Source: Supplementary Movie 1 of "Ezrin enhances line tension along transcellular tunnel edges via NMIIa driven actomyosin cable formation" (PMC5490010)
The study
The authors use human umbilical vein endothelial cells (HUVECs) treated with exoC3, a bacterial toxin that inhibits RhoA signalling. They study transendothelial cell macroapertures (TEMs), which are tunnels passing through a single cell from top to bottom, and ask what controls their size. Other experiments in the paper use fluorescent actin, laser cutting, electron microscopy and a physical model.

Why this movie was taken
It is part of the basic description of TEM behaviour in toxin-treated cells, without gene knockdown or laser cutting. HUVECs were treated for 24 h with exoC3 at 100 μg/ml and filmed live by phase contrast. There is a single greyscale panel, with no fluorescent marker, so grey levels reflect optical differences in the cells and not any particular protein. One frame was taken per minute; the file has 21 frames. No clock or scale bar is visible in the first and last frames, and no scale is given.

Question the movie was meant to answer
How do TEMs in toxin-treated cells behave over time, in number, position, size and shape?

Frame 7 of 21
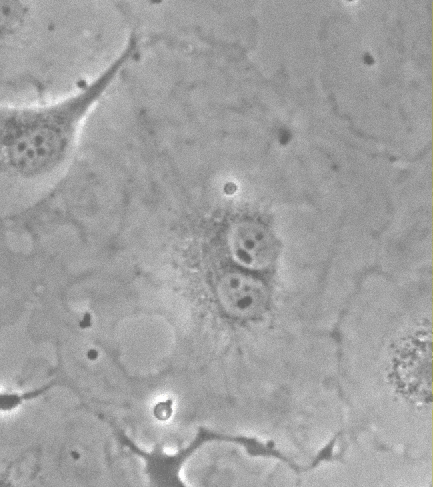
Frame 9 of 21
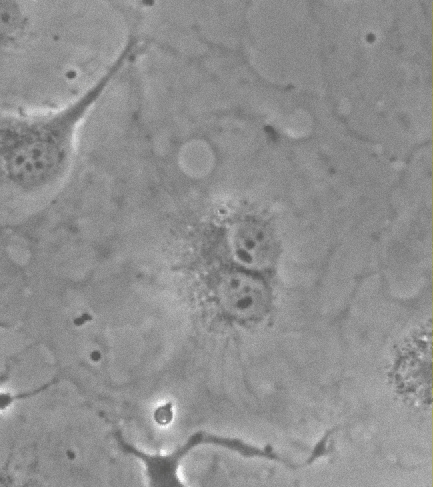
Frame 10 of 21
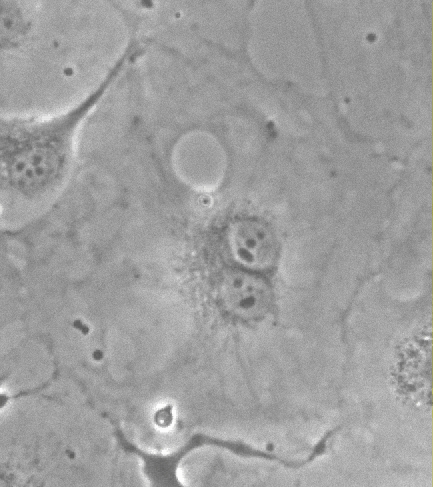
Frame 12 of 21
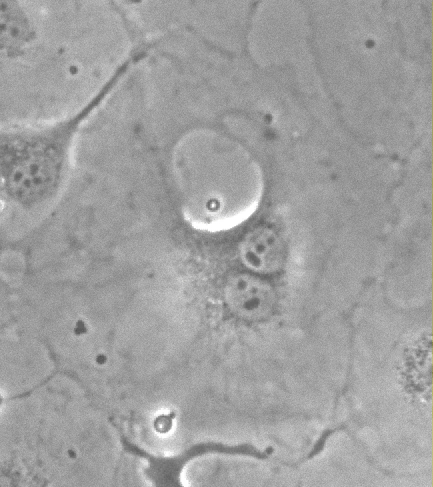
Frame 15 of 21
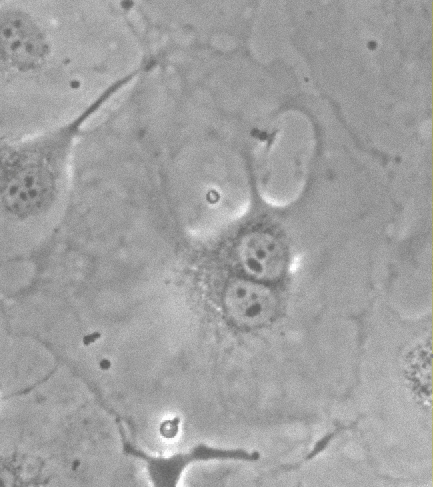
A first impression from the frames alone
One rim advances into thick cytoplasm while the opposite rim is already filling. Seen: the hole opens in thin cytoplasm, but its far edge hardly moves while the side facing the nuclei sweeps into the organelle-rich centre. At frames 12-13 the far and left outline weakens, with grey patches inside it, while the nuclear-side edge still bulges outward as a lobe. The tunnel therefore shifts toward the nuclei rather than widening and then closing as one unit. Inference: each rim segment may keep its own clock, with the oldest or thinnest segments gaining protrusive actin first, or the thick side lacking a stiff actin border. A simple picture of uniform tension and even rim resistance does not predict more widening toward the thicker side.

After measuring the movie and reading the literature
One hole widens and heals at once
In toxin-treated blood-vessel cells, some holes through the cell begin to fill along one part of their edge while another part is still moving outward, although this was seen clearly in only one unmanipulated tunnel and in three tunnels of cells lacking a ring protein.

The decisive test, labelled actin in several unmanipulated tunnels followed to closure, cannot be run on these files. What follows is one control tunnel plus three in knockdown cells.

The source paper treats a toxin-induced tunnel as opening under tension, being held by an actomyosin ring, then closing by thin actin sheets, with opening and closing separated in time. Movie 1's large tunnel breaks that order briefly. It opens almost evenly for one minute, then lopsidedly toward the nuclei: 27 px against 4 px between frames 10 and 11. At frame 11 its interior is clean; at frame 12 patches lie inside the far and left rim. In the next minute the lower-left edge moves out by 11-20 px, faster than in the minute before, against about 2 px positional uncertainty. Far-rim contrast halves from frame 11 to 13 while near-rim contrast rises, so defocus is unlikely. The overlap lasts one frame interval, and the hole's length along the nuclear axis does not grow during it.

Of three tunnels examined in Movie 1, only this one shows measurable overlap. The second tunnel's numbers go against it, and the lower-left tunnel was judged only by eye.

Three of five other movies show the overlap, in one tunnel each. In Movie 9, with labelled actin every 2 s, an actin-rich patch grows from one arc by 32 s while the hole's area nearly doubles by 146 s. In Movie 6 a nuclear-side lobe advances while the left rim fills, by 5 to 16 px depending on how strictly filling is timed. In Movie 8 a sheet spreads from the nuclear side while the outer lower rim advances. All three cells lack ezrin or myosin II and one was laser-cut, so a weakened ring may be the usual condition.

The reader's idea of separate local timing is therefore supported. The idea that thin-side rims fill first is not general: two of four overlap tunnels fit, one is reversed, one cannot be assigned. What triggers the switch is untested.

The paper prints an instance without comment: Fig. 5d shows a ruffle on one arc of a widening hole. Fig. 1d shows partial-rim sheets in a fixed cell. A reviewer raised competition between opening and closing, and the authors answered that waves follow the plateau in controls. What remains new is one unmanipulated tunnel that does otherwise. It is a modest counterexample, not evidence that the model fails in general.

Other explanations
(a) Far rim fades only by focus or contrast: about 0.05. Needed test was same-frame sharpness elsewhere; it came out against this rival. Movie 9 shows the overlap with an actin label.
(b) Strict opening-then-closing blurred by 60 s frames: about 0.1. Against: patches precede the lobe advance; Movies 6 and 9 at 10 s and 2 s. For: a single interval in the only control case.
(c) Drift or nuclear motion: under 0.05; the lobe moves far more than reference disagreement.
(d) Overlap is produced by weakening the ring: about 0.4 as the reason it is conspicuous in three of the four cases; cannot be excluded as the usual condition. Movie 1 is the only exception.
(e) The particle beside the near rim biases opening: about 0.1; engulfed at frame 11, when the asymmetry appears.
(f) The neighbouring tunnel squeezes the right rim: visible only from frame 13, after filling began.
(g) Thick cytoplasm versus weak attachment or weak cable as cause of the late lobe: cannot be separated.

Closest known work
Nearest: PMC5490010 itself (opened). Same: the overlap is visible unremarked in Fig. 5d and Movie 9 (ezrin depleted, ablated), with partial-rim sheets in Fig. 1d. Different, and what is left as new: the same order in one unmanipulated tunnel, rim-resolved timing, and its conflict with the paper's stated separation.
PMC8185649 (opened, passages): WAVE enrichment follows local edge velocity and flattening around closing tunnels, so rim segments differ in closure; no simultaneous widening in passages read.
PMC10959525 (opened, passages): whole-tunnel opening and closing times in control and caveolin-depleted cells; tunnels open where cells are thin; no rim-resolved overlap in passages read.
PMC4320108 (listing only): local lamellipodia in endothelial monolayers.
The 2011 MIM, 2012 dewetting and 2017 Fedorov-Shemesh papers were not found here and not checked.

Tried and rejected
Measurements against the reading: Movie 1's second tunnel does not show measurable overlap. From 14 to 15 its ends move (bottom 186 to 196, top 111 to 100), but interior minimum rises 127 to 132 and SD falls 8.3 to 7.1; filling is measurable only from frame 16, when the bottom moves just 2 px. My first draft called this weak support; withdrawn. Movie 1's lower-left tunnel was judged by eye only: patches appear on its nuclear-facing side, which speaks against thin-side-first. Movie 8's texture SD shows no filling signal (2.7-4.5, no trend) and its right rim is static or retreating (459 to 451), so that case rests on visible wave fronts plus the lower rim. Movie 6 left-rim count is noisy (9-21 before frame 94); other tunnels there were not scored.
Methods rejected: unconstrained rim detection, global phase correlation, siNMII rim detector before frame 88. The first attempt at the lobe test was cut off by the output limit and rerun.
Missing tests that the present data cannot supply: actin, membrane or thickness signal in Movie 1, Arp2/3 perturbation, and a set of unablated controls followed to closure at seconds resolution.

